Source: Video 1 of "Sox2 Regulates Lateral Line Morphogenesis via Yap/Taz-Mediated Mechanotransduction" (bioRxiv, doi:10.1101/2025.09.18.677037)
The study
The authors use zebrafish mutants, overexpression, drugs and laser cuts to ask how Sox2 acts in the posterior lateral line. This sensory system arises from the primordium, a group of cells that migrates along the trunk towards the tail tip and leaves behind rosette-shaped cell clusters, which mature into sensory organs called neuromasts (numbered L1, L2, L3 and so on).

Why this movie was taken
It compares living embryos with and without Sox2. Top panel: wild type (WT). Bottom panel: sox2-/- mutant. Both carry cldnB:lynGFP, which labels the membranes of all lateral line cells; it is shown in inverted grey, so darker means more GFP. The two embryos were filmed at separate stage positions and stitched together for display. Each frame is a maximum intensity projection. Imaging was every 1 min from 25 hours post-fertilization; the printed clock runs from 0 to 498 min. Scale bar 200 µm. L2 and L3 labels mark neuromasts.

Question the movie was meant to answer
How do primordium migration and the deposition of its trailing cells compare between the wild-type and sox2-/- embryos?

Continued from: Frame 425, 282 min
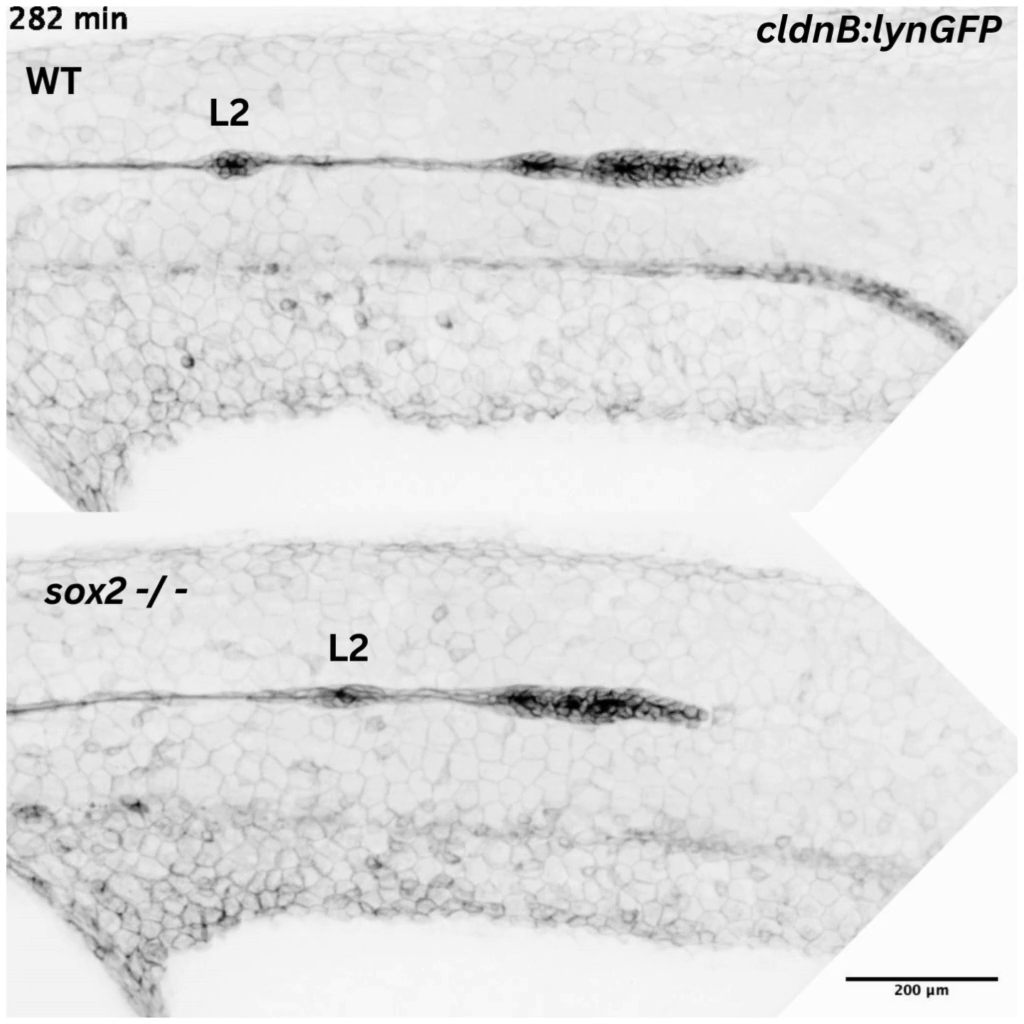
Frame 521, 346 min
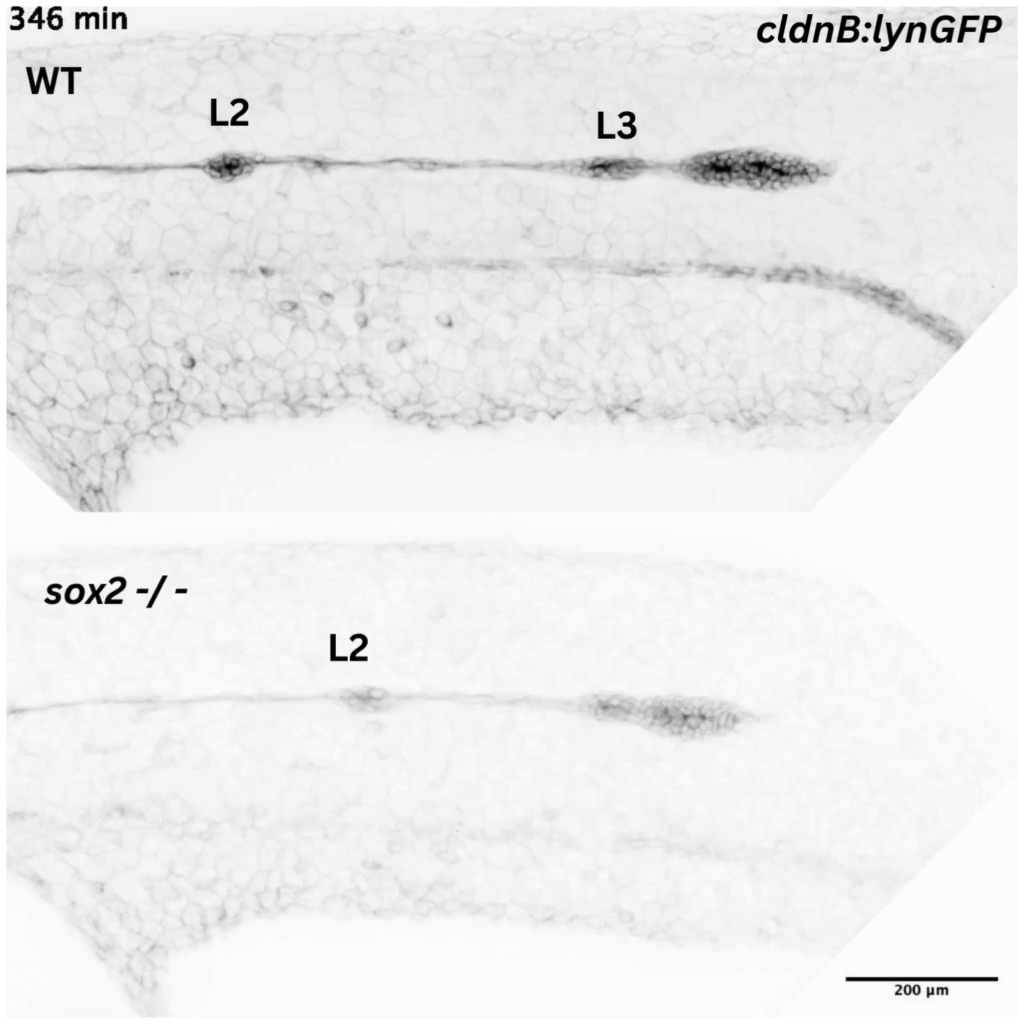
The wild-type primordium is separating its next proneuromast, labelled L3, but L3 has not been parked: it still travels about 90 µm in 64 min, against about 105 µm at the tip and 120 µm at the body's rear edge. A short neck therefore opens between them and is thin from about 320–330 min. As with L2, detachment appears to begin before motility is lost. Wild-type L2 is now essentially stationary.

In the sox2 mutant the front stalls again. A second rounded cell, just behind the tip, divides at about 288 min, and between about 298 and 332 min the tip gains only about 20 µm while the cell groups behind it keep to roughly 1.7 µm/min. The primordium shortens and its front becomes blunt, until leaders draw out a new narrow projection from about 337 min. This again fits stretch and refill, with followers catching up with a stalled front. A constriction now sets off a rear cluster, still broadly attached, so the mutant's second deposition again comes later. Mutant L2 drifts only 20–25 µm and rounds up, favouring late compaction over failed compaction.

The mutant's skin dims with its lateral line at 346 min, so this is not GFP loss.

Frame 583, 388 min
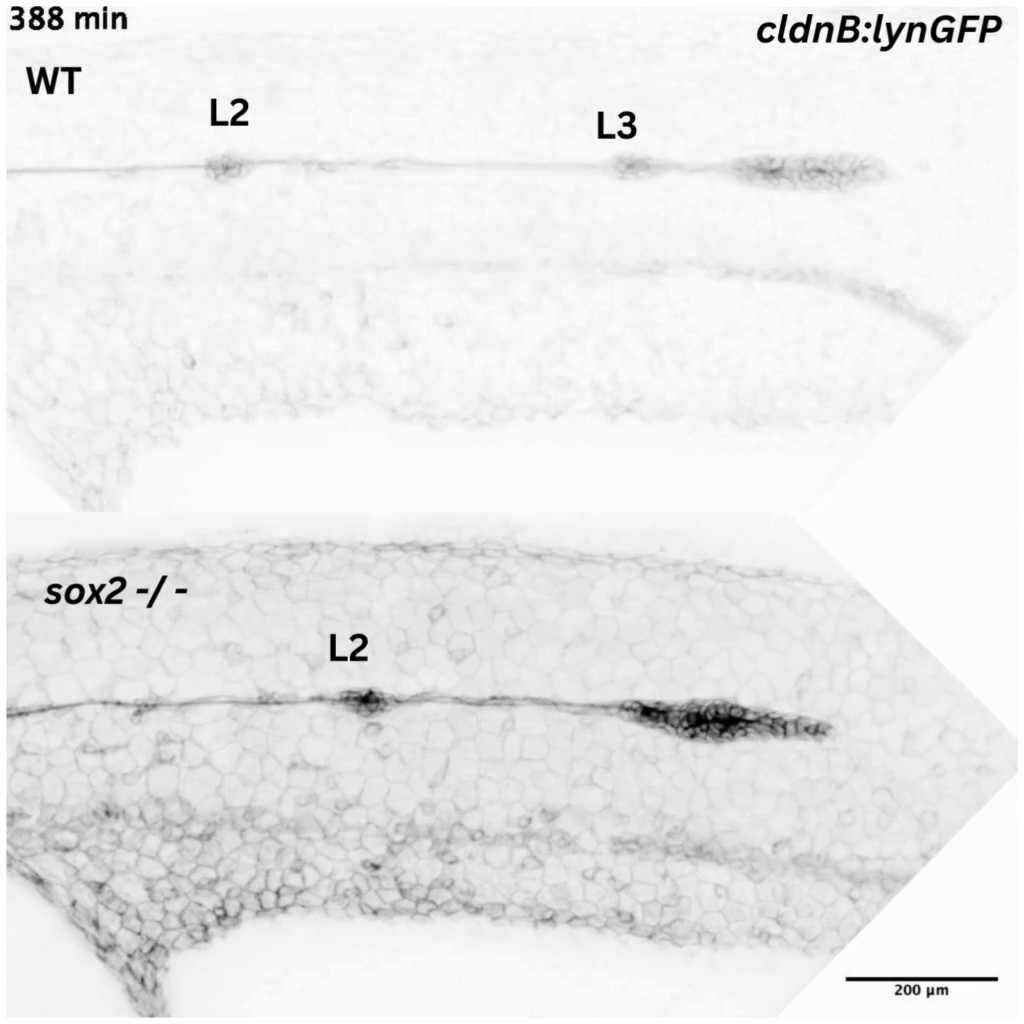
The wild type now parks L3, while the sox2 mutant's next cluster still travels with its primordium. Wild-type L3 slows from about 1.4 to 0.7 µm/min, creeping 25–30 µm in 42 min while the primordium advances about 60–65 µm. The neck between them roughly doubles, again showing that separation begins before motility is fully lost.

In the mutant, the rear cluster's focus moves about 53 µm, as far as the dense foci ahead of it, so it has not begun to fall behind. No thin neck opens and the constriction becomes less distinct. The primordium instead lengthens at its front, where the tip gains about 75 µm as leaders draw out into a narrow projection after their stall. Rear cells therefore seem to remain motile, firmly attached, or both, at a stage when the wild-type cluster is already being left behind.

Mutant L2 is now stationary, with a compact, dense centre, so its trailing cells do eventually stop.

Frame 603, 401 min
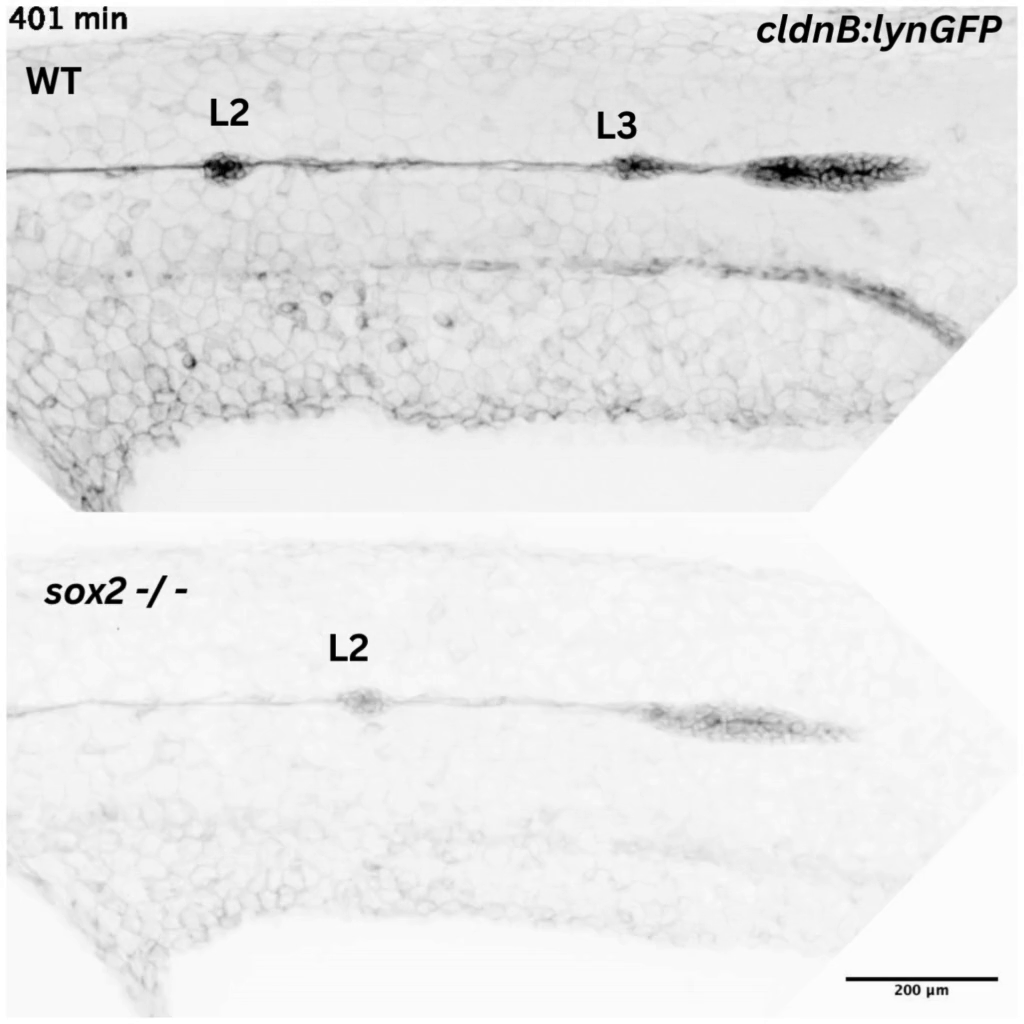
The wild type has now almost completely parked L3, whereas the sox2 mutant's rear cells still travel, though they may be starting to lag. Wild-type L3 moves no more than about 5 µm in 13 min, while the rear edge of the body gains roughly 15–20 µm and lengthens the thin chain between them. A dense focus at the rear of that body is probably the centre of the next rosette, not yet pinched off.

In the mutant, the rear focus advances about 16 µm, near 1.2 µm/min, against about 20–27 µm for the foci ahead of it and about 27 µm at the tip. The spacing between rear and body grows by only a few micrometres, and no neck opens, so the primordium stays long and slender. Continued motility of the rear cells, perhaps with sustained adhesion, still fits best. Mutant L2 remains still, so its cells can stop once released.

The mutant's dimming includes skin and duct, so it is not GFP loss.

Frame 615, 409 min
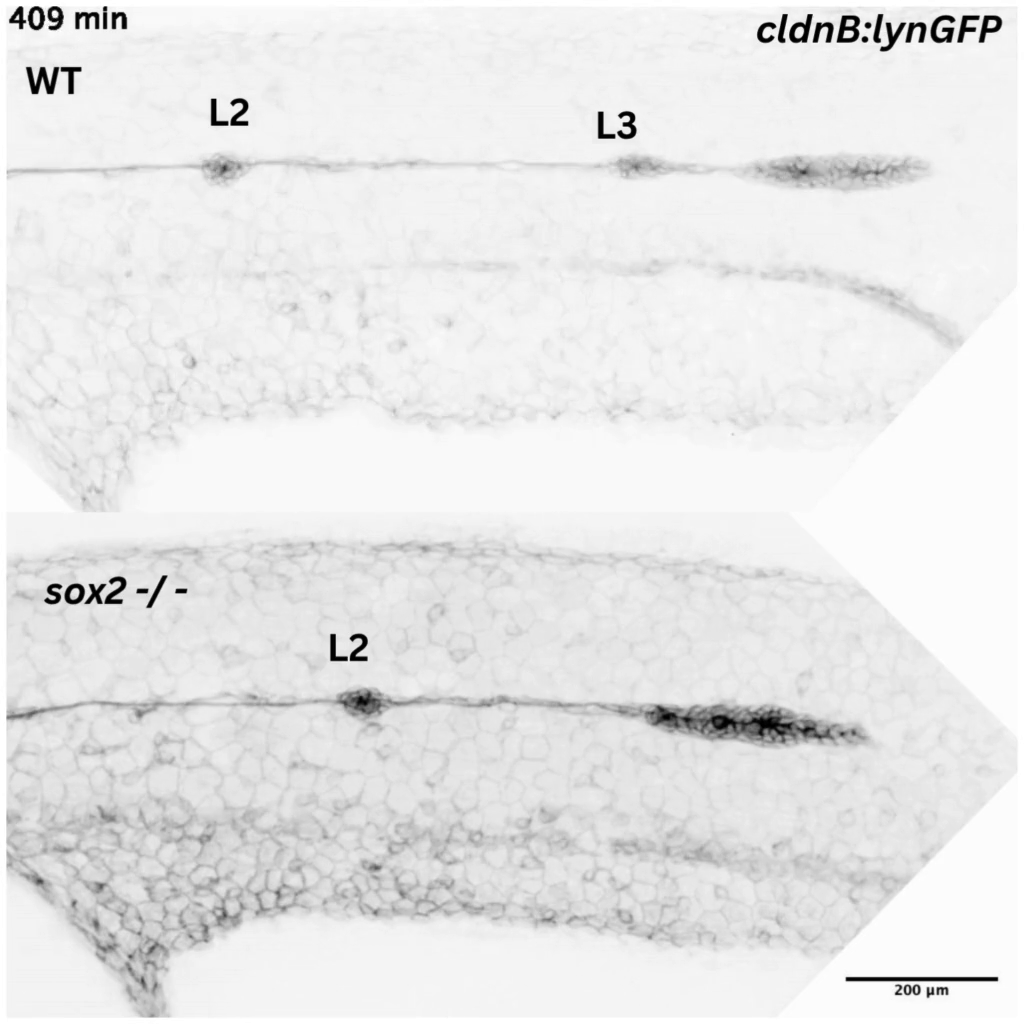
The sox2 mutant's rearmost cells continue to lag slightly, but they have not let go. Over 8 min the mutant tip and main body advance about 13–17 µm, while a small rear group with its own dense membrane focus gains about 8–10 µm and the gap between them widens slightly. No thin neck opens. The difference is only a few micrometres, but it is in the same direction as over the previous 13 min. The mutant still holds several dense foci along its length, probably rosette centres, so assembly again looks less affected than release. A pale-centred ring of membrane just ahead of the rear group could be a rosette lumen or a rounded, dividing cell.

In the wild type, L3 stays essentially parked while the primordium moves on and the chain behind it lengthens slightly. L2 is stationary in both embryos. The wild type's dimming includes its skin and duct, so it is not GFP loss.

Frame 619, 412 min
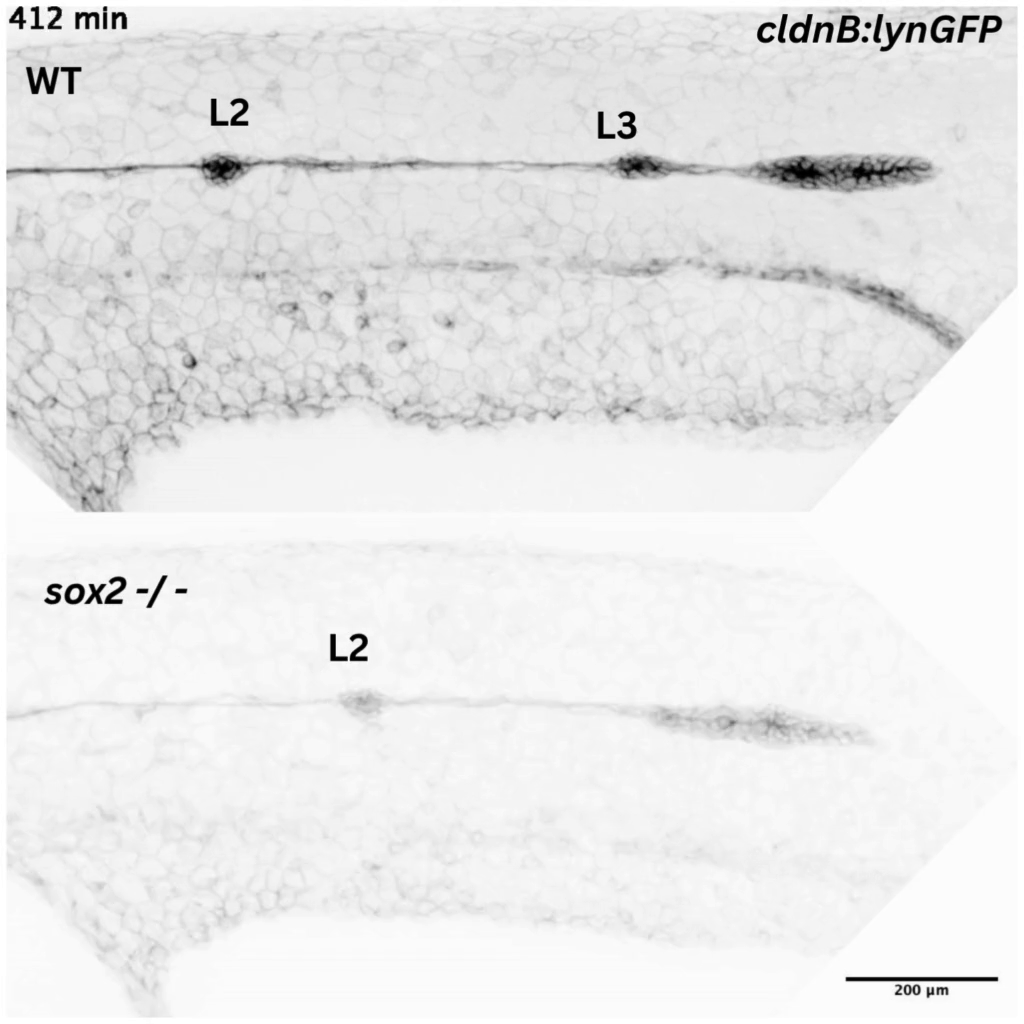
Both primordia simply keep migrating: each tip gains only about 5 µm in 3 min, in line with the earlier 1.6–2 µm/min, and neither embryo completes a new step of deposition. In the sox2 mutant, the small rear group and its dense focus still travel with the body and no thin neck opens. Any extra lag is too small to measure here, so the slight slowing suggested at 409 min remains unconfirmed. The pale-centred ring ahead of that group persists and moves with its neighbours, which fits either a rosette lumen or a rounded cell that has not divided.

In the wild type, L2 and L3 stay parked. With membrane signal restored, the primordium shows a strong rear focus and another further forward, probably successive rosette centres, with no constriction between them yet.

The mutant's dimming affects skin and duct as well, so it is not GFP loss.

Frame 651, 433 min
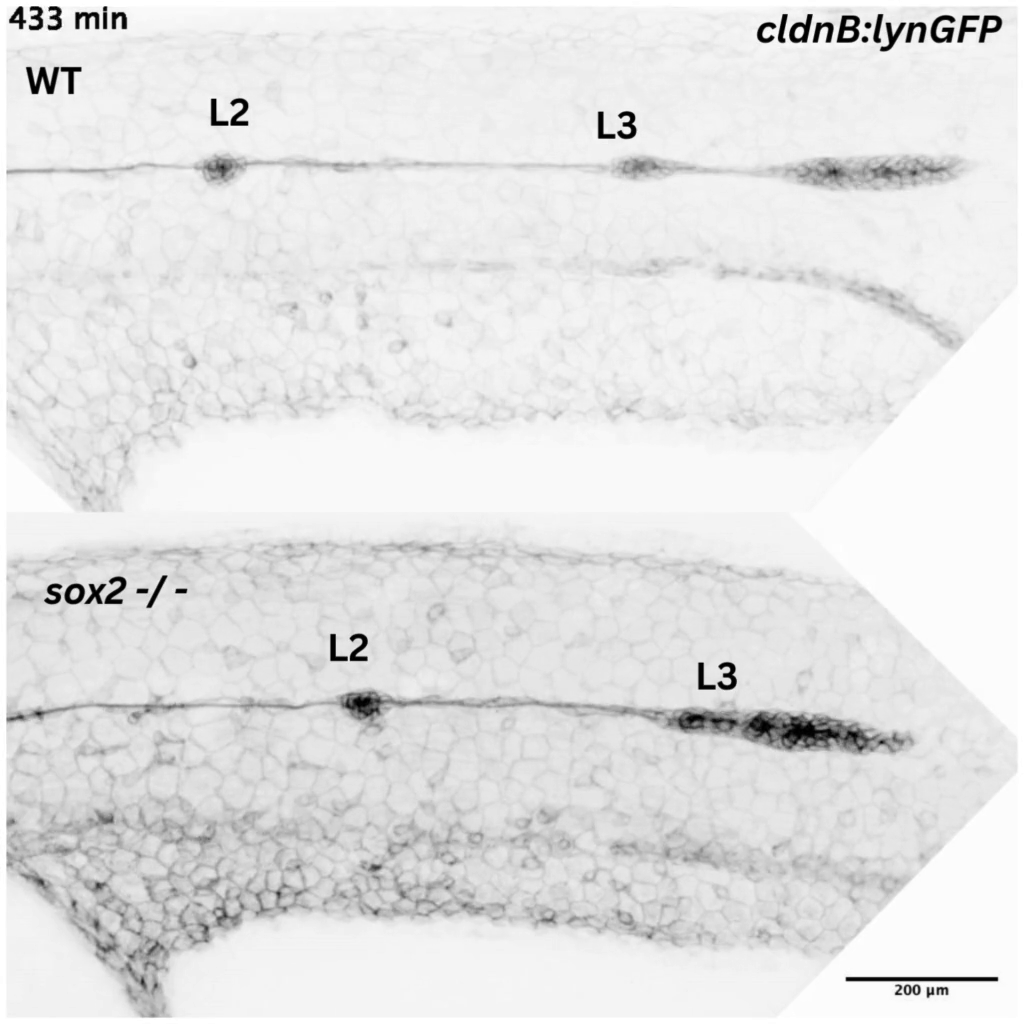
The sox2 mutant is now beginning to set its next proneuromast, L3, apart from the primordium, but has not released it. Over 21 min the dense focus in the rear group moves about 30 µm, against about 40 µm for the main focus ahead of it, and a shallow constriction becomes clear between them. This supports the slight lag suspected at 409 min. The thick link and continued travel, near 1.5 µm/min, suggest that these cells are losing motility gradually while still adhering to, or being pulled by, the body.

The pale-centred ring travels with the body and ends up ahead of the constriction, so it is not part of L3.

Wild-type L3 stays parked while its primordium advances roughly 40 µm and the chain lengthens. Measured from the start of the yolk extension, mutant L3 is already level with or slightly beyond wild-type L3 and still moving, again favouring prolonged migration of trailing cells over simple stage delay. Wild-type skin and duct dim too, so this is not GFP loss.

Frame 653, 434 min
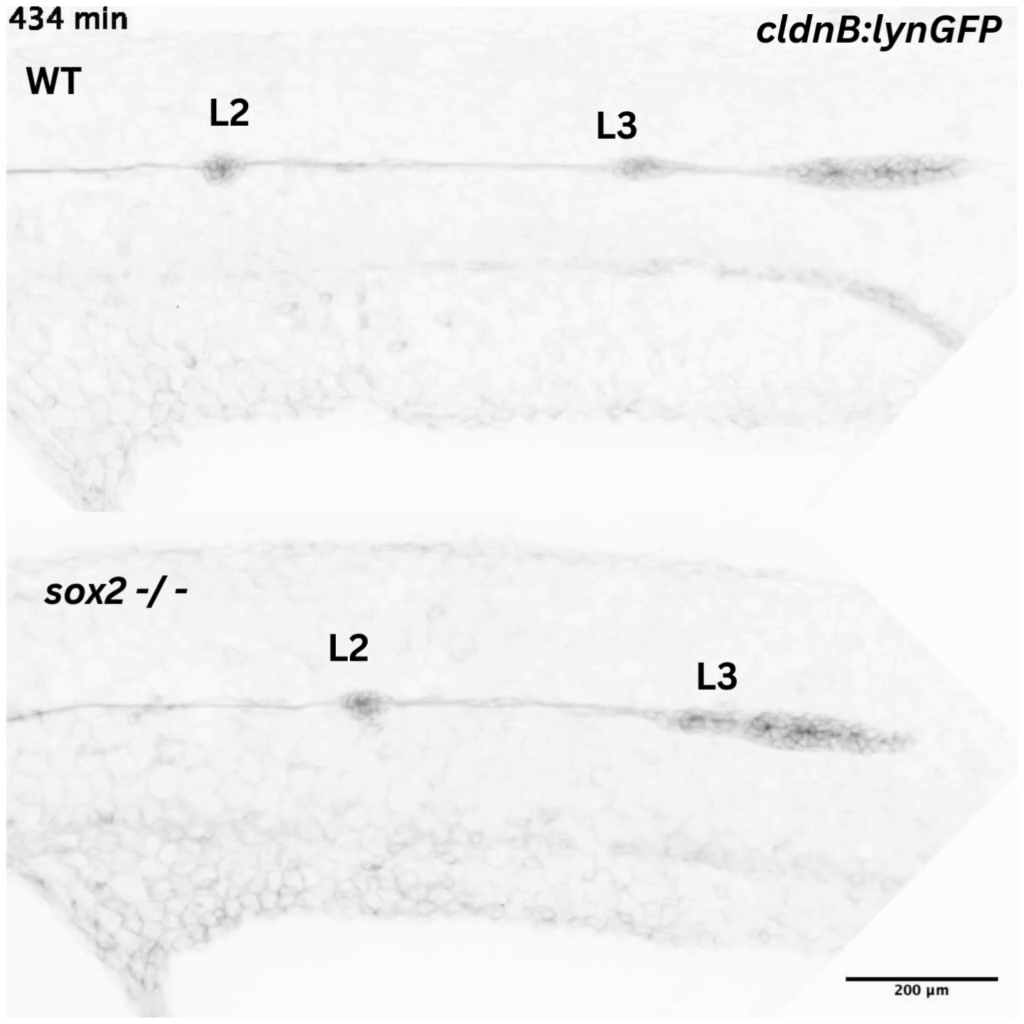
Neither lateral line changes measurably in this one-minute step, as expected for primordia moving at about 1.6–2 µm/min, and no deposition step is completed. The sox2 mutant's L3 keeps its own dense membrane focus and remains joined to the primordium by a broad bridge of cells, so it is set apart but not released. The shallow constriction survives the loss of signal, which supports it being a real boundary between cell groups. Just ahead of it, the dense mass now resolves into closely packed cell outlines around stronger foci, in keeping with rosettes still being assembled without Sox2.

In the wild type, L2 and L3 stay parked and the thin chain still links L3 to the primordium, so the contrast in release is unchanged. Skin and pronephric duct dim along with the lateral line in both embryos, so this is not GFP loss.

